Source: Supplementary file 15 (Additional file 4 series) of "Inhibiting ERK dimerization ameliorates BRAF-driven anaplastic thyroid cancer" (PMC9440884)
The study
The authors treat four human anaplastic thyroid carcinoma cell lines, two with BRAF mutations (8505c, OCUT2) and two with RAS mutations (CAL62, HTH83), with DEL-22379, described as an ERK dimerization inhibitor, or with the MEK inhibitor U0126, and test signalling and tumour-related behaviour.

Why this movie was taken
It is a representative time-lapse from the scratch wound assay. A confluent monolayer was treated with mitomycin C for 2 h to halt proliferation, scratched, washed, and filmed in medium with 10% serum plus vehicle (DMSO), DEL-22379 (1 or 2.5 µM) or U0126 (10 µM). The file carries no label; from file order it is probably OCUT2 with 1 µM DEL-22379, but line and treatment are unsure. Single transmitted-light panel, no fluorescent marker; the scratch runs horizontally. 49 frames; the paper says cells were recorded for 20–24 h. Frame interval and scale not given.

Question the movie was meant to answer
Do the cells move into the cell-free gap under this condition, and how far?

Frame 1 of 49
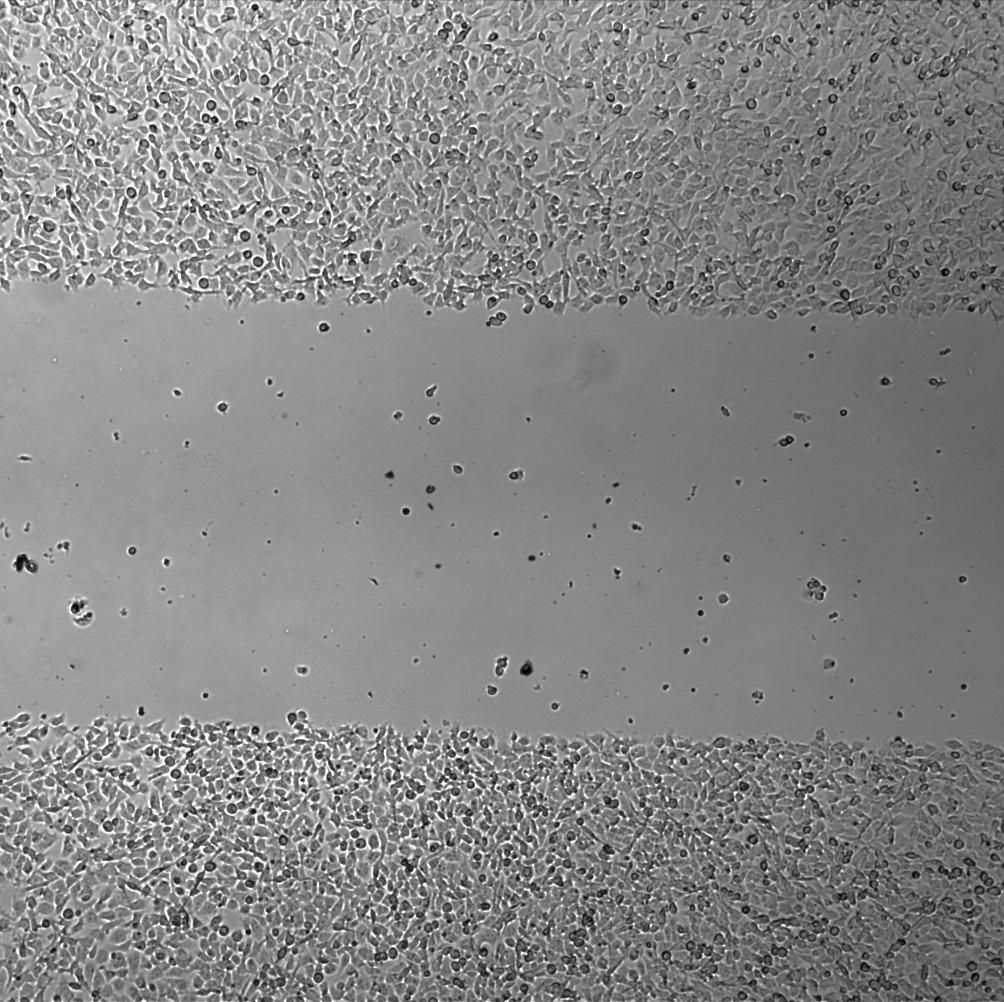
The system is a monolayer of human anaplastic thyroid carcinoma cells that has just lost its neighbours along a scratch. The cells are packed but only loosely epithelial: many are polygonal, others are spindle-shaped with small spaces between them, as expected of a dedifferentiated carcinoma with weak junctions. In other wounded monolayers, cells at a free edge polarise toward the open space, push out Rac- and Arp2/3-driven lamellipodia, grip the substrate through integrin adhesions and pull forward with actomyosin, while followers move up behind. ERK signalling, constitutively driven here by mutant BRAF or RAS, promotes this through adhesion turnover, myosin activity and motility genes. The experiment asks whether that drive survives the treatment, probably DEL-22379, which is meant to block ERK dimerization. Mitomycin C should make any closure reflect migration rather than division.

At this moment migration has barely begun. Both margins are fairly straight, the gap spans roughly two-fifths of the field's height, and it holds only rounded cells and fragments, probably left by scratching. Most border cells are compact, with only a few short pointed protrusions. Rounded, dark cells scattered through both sheets may be loosely attached, dying or arrested; one frame cannot distinguish these.

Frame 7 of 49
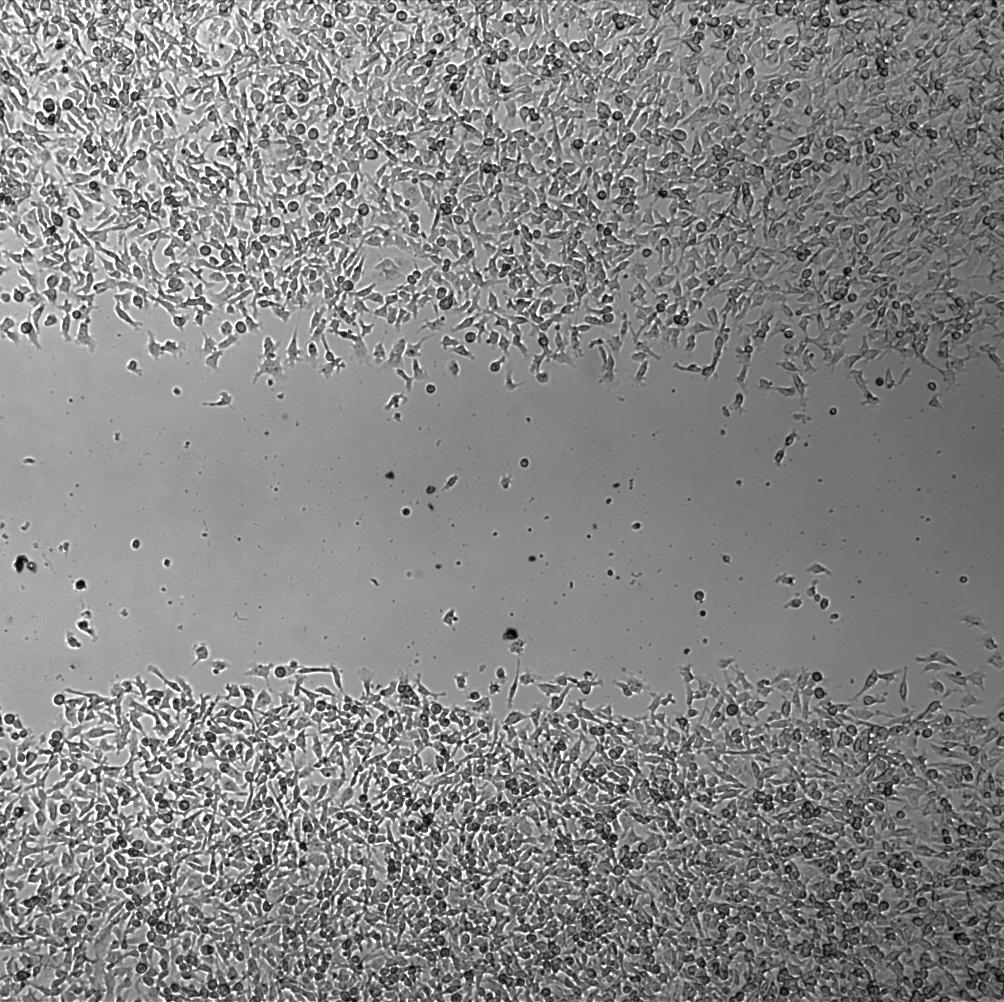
The carcinoma cells on both sides have begun to migrate, so the treatment, whatever it is, has not blocked the start of motility. The fronts first advance as fairly continuous borders, then loosen into ragged fringes of spindle and multipolar cells, some already separated from the sheet. The gap has narrowed by roughly a quarter. Losing neighbours while moving suggests weak cadherin adhesion and mesenchymal, cell-by-cell migration, with each cell probably cycling through protrusion, integrin grip and rear release. Behind the fronts, many cells also elongate and spaces open, so motility is not confined to the border.

Some rounded cells in the gap were alive, which refines my first note: clumps there break up, and several of their cells spread on the substrate. They can fill space without having migrated from the edge.

Dark, rounded cells look more numerous within the sheets, especially the lower one. Stress from drug or mitomycin C is possible, but a focus shift could exaggerate the increase.

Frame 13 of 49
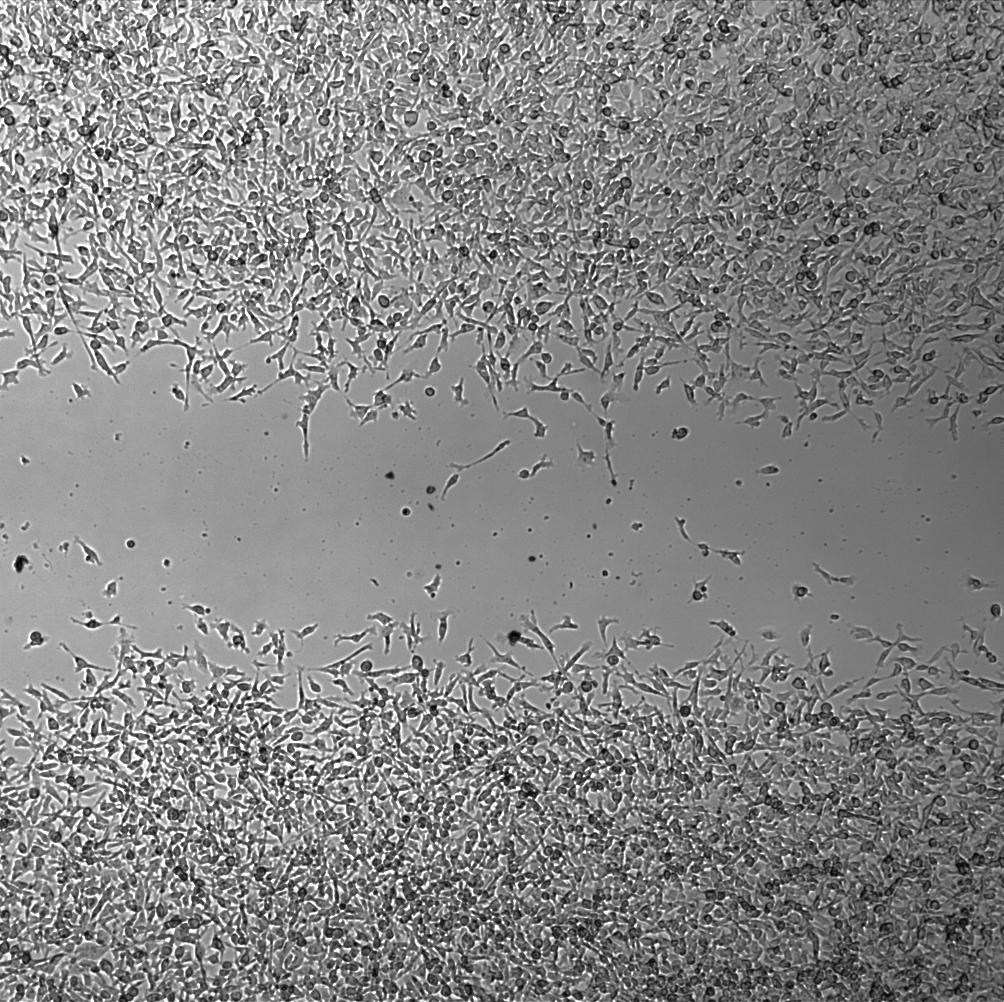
The carcinoma cells keep invading the gap from both sides, now mostly as a loose, widening fringe and somewhat more slowly than during the first interval. The space between the leading fringes has shrunk by about another quarter, while the dense lower border advances less than the scattered cells ahead of it. Scouts are therefore outrunning their followers, which supports the earlier reading of weak cell-cell adhesion.

Many front cells are now spindle-shaped, some with very long, thin processes, especially along the upper front. Some processes may be leading protrusions, others tails left by slow rear release; stills cannot separate them. Detached cells in the gap elongate and change position without all heading the same way, so crowding behind the border probably supplies much of the net direction.

Dark, rounded cells do not keep accumulating near the fronts, which weakens my suggestion of increasing stress. Whatever the treatment, motility persists; without a control, partial slowing remains possible.

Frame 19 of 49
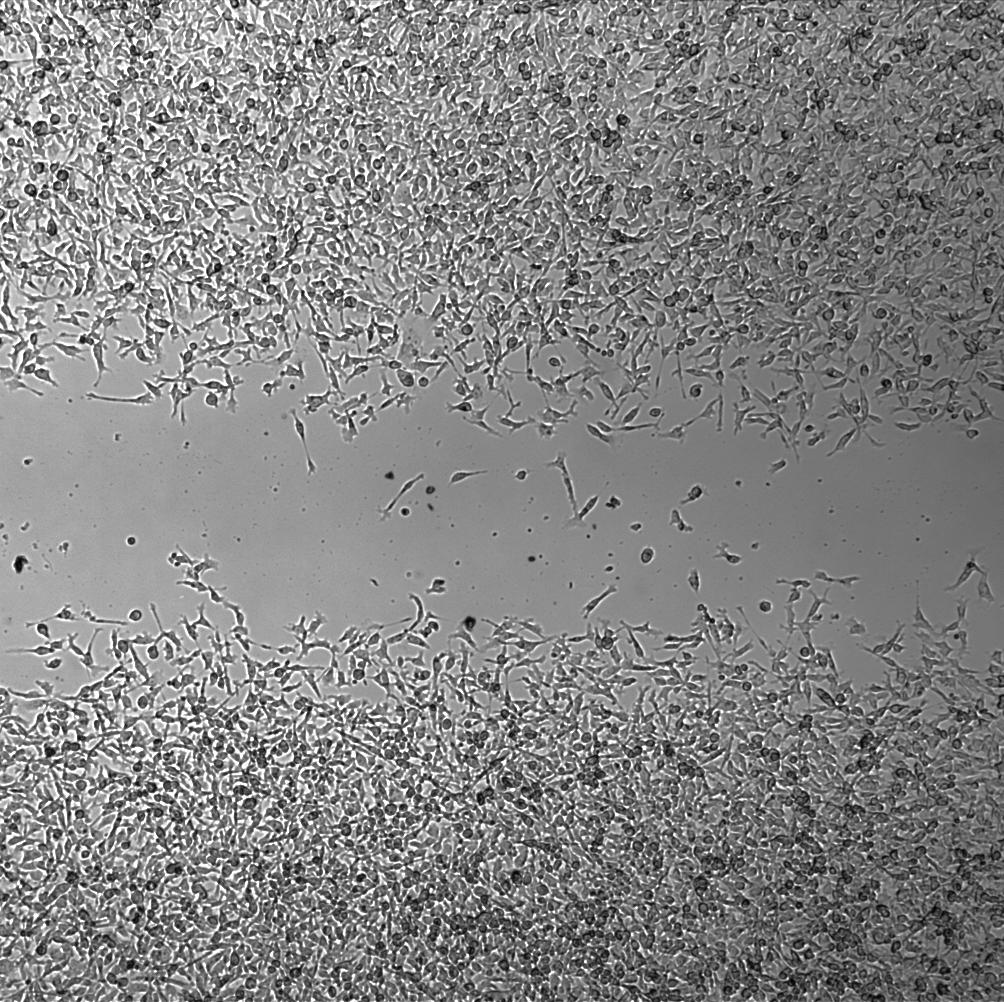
The carcinoma cells are now filling in the invaded zone more than extending it. Followers crowd the loose fringes, so the densely occupied border moves forward, clearly on the lower side, while the leading fringes approach each other by only about a seventh. That is less than half the pace of the last interval. Probably, cells that reach open substrate have fewer neighbours pushing from behind and wander more; a growing drug effect cannot be excluded without a control.

One elongated cell at the upper front rounds up, is replaced within one frame by two equal rounded bodies, and these then begin to flatten. Division is the best reading, so mitomycin C has probably not arrested every cell.

Detached spindle cells in the gap change position and orientation, some mostly sideways, which supports weak directional guidance. At the upper front, one cell that had stretched far forward separates as a free spindle, so its long form ended in departure rather than a lasting bridge.

Below, several scouts meet and line up in a chain reaching back to the fringe. Adhesion is thus weak but perhaps not absent; simple collision could also align them.

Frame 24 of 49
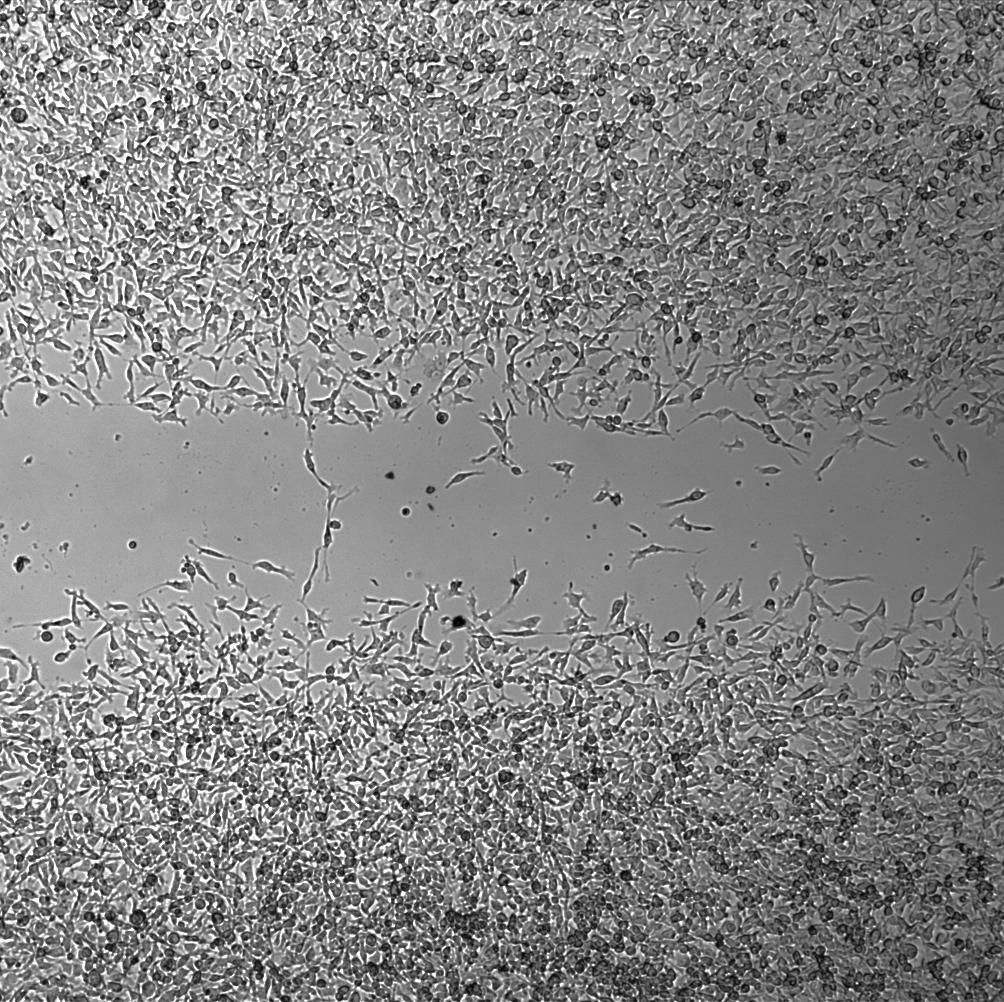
The carcinoma cells keep closing the gap slowly: the leading fringes approach by roughly another tenth, with most of the forward gain on the lower side, while followers fill both fringes so that the densely occupied borders move up behind the leaders. The treatment therefore still permits motility, but individual movement converts poorly into net closure.

The free cells show why. A pair in mid-gap stretches apart and separates, and one cell appears to travel down to the lower fringe. Another free cell or pair drifts sideways to meet the spindle that left the upper front, and by now they form a thin chain almost spanning the gap. This is probably an encounter between wandering cells, held by contact or weak adhesion, rather than the sheets reaching across; a lower-fringe cell may have joined it.

The earlier chain ahead of the lower fringe has meanwhile broken into separate spindles. That favours transient contact over stable junctions, so the new bridge may not last. Without a control, none of this shows whether the treatment slows migration.

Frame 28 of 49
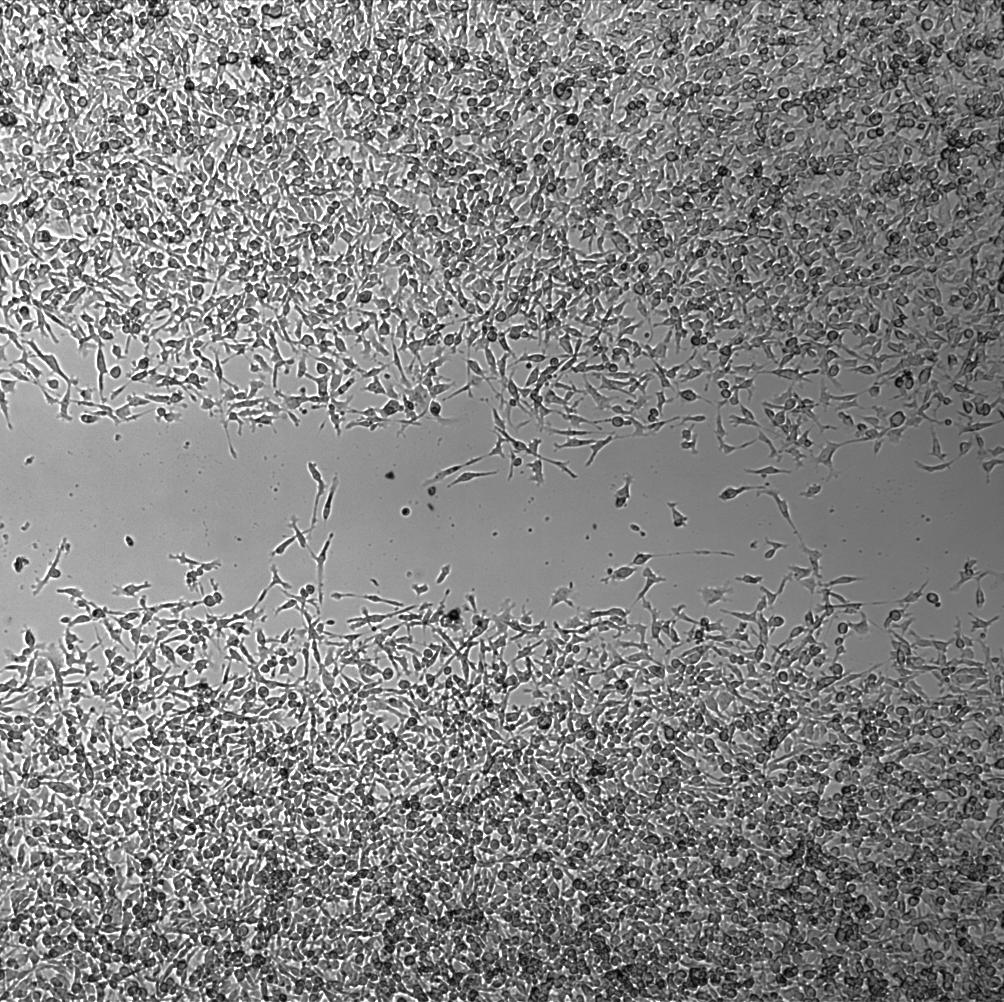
The carcinoma cells remain motile, and over this short interval they rearrange while the fringes approach by roughly another tenth, unevenly. In the half holding the thin bridge, little open substrate is lost. Farther along, more cells gather below the upper front, joining a formerly sparse group of scouts there, and free spindles extend toward the lower fringe.

The thin bridge behaves as transient contact would predict. It first breaks near its upper end, then some cells touch again, and by now several spindles lie side by side or branch from the lower fringe, with clear space separating them from the upper front. Each cell probably keeps protruding and retracting while its contacts with neighbours form and fail, so this chain does not pull the two sheets together.

Rounded cells, some in pairs or small clusters, look more numerous in the lower fringe. At its edge, a cell that had drawn up into a rounded body is followed by two closely apposed rounded bodies. This may be another division that escaped mitomycin C, although two cells meeting cannot yet be excluded; retraction or weak attachment could explain other rounded cells.

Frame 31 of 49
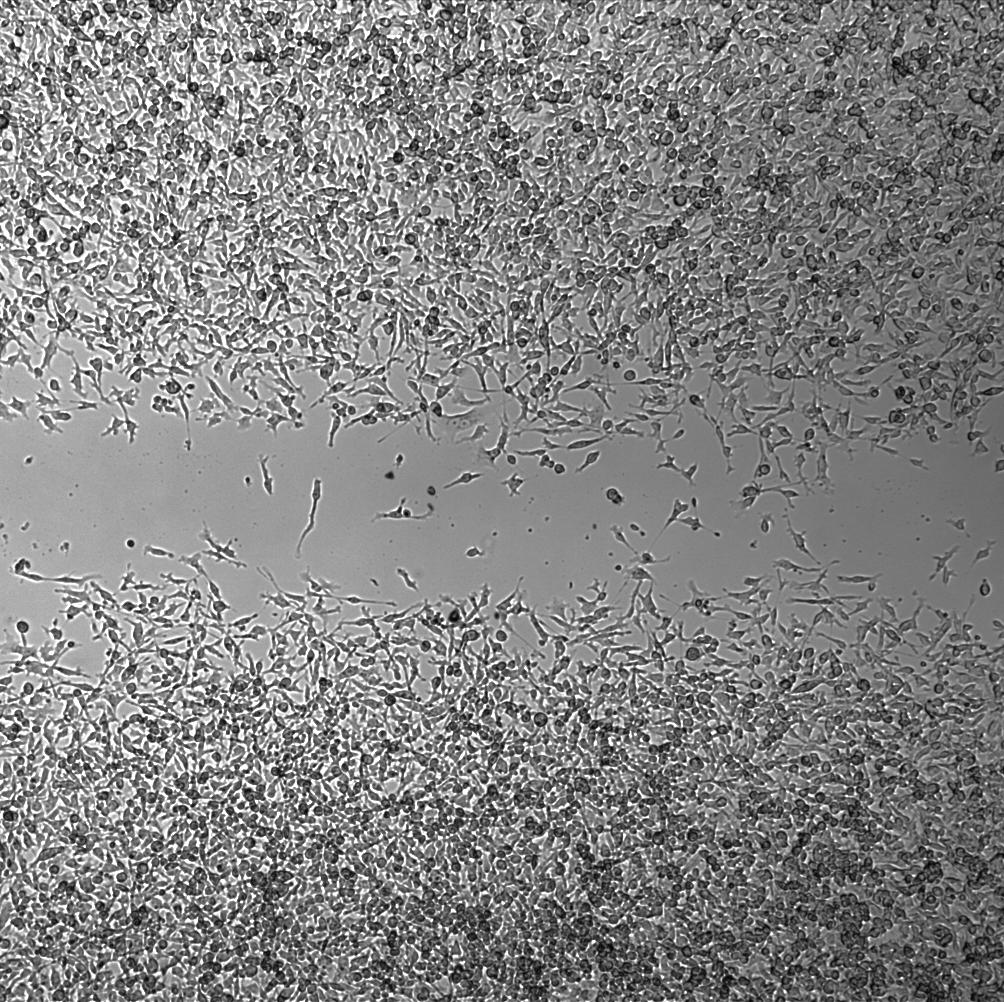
The carcinoma cells bring their fronts closer by about another tenth, yet free cells contribute unreliably because they can turn back as readily as they cross. The former bridge dissolves completely and its members go separate ways. One spindle appears to return to the upper front, another drifts partway toward it, a third stays in mid-gap and stretches, and one moves sideways along the lower fringe. That confirms the contacts were brief; protrusions probably compete at both ends of each cell, with little lasting front-rear polarity.

Behind these wanderers, followers fill a hollow in the lower fringe, so the occupied area gains cells. The paired rounded bodies at that fringe flatten and stretch into two spindles, which strengthens the reading that one cell divided. Some of the filling may therefore be new cells rather than migration alone.

A thin process at the upper front appears to lose its link to the cell, and a small rounded body later lies nearby. It may be a torn-off fragment, implying that grip outlasted retraction. A knot of rounded bodies among the upper leaders could be blebbing, dying cells or clustered retracted ones.

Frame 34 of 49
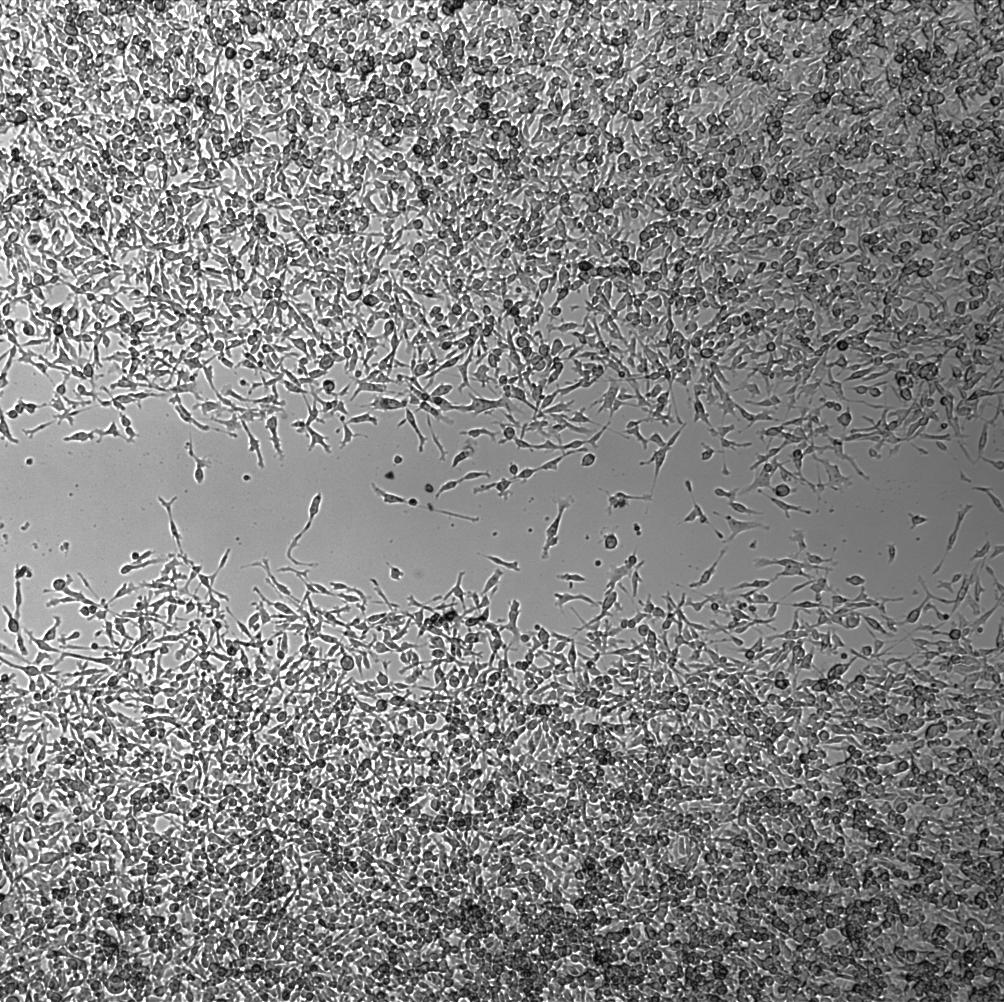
The carcinoma cells close the gap a little further, and individuals now show both directed crossing and division. Two neighbours leave the lower fringe together, then part. The leader crosses about half the local gap and nearly meets the upper front, while the other follows with a forked, probably leading, protrusion. Sustained polarity lets such a cell cover ground far faster than either front, so my picture of free cells with little lasting polarity was too general.

At the upper front, a spread cell rounds up, appears as two equal rounded bodies one frame later, then as two elongating cells still touching. This is the clearest division so far: mitomycin C arrest is incomplete, and rounding here is mitotic.

Polarity still varies: the long mid-gap spindle barely moves although its thin tail reaches the lower fringe, and another free spindle rejoins the upper front.

The small body near the detached process stays almost in place until the crossing cell meets it, consistent with a fragment still gripping the substrate. The knot of rounded leaders breaks up, which favours transient clustering, though some could have detached.

Farther along, scattered cells from both fringes nearly meet, but substrate remains open between them. Partial inhibition cannot be judged.

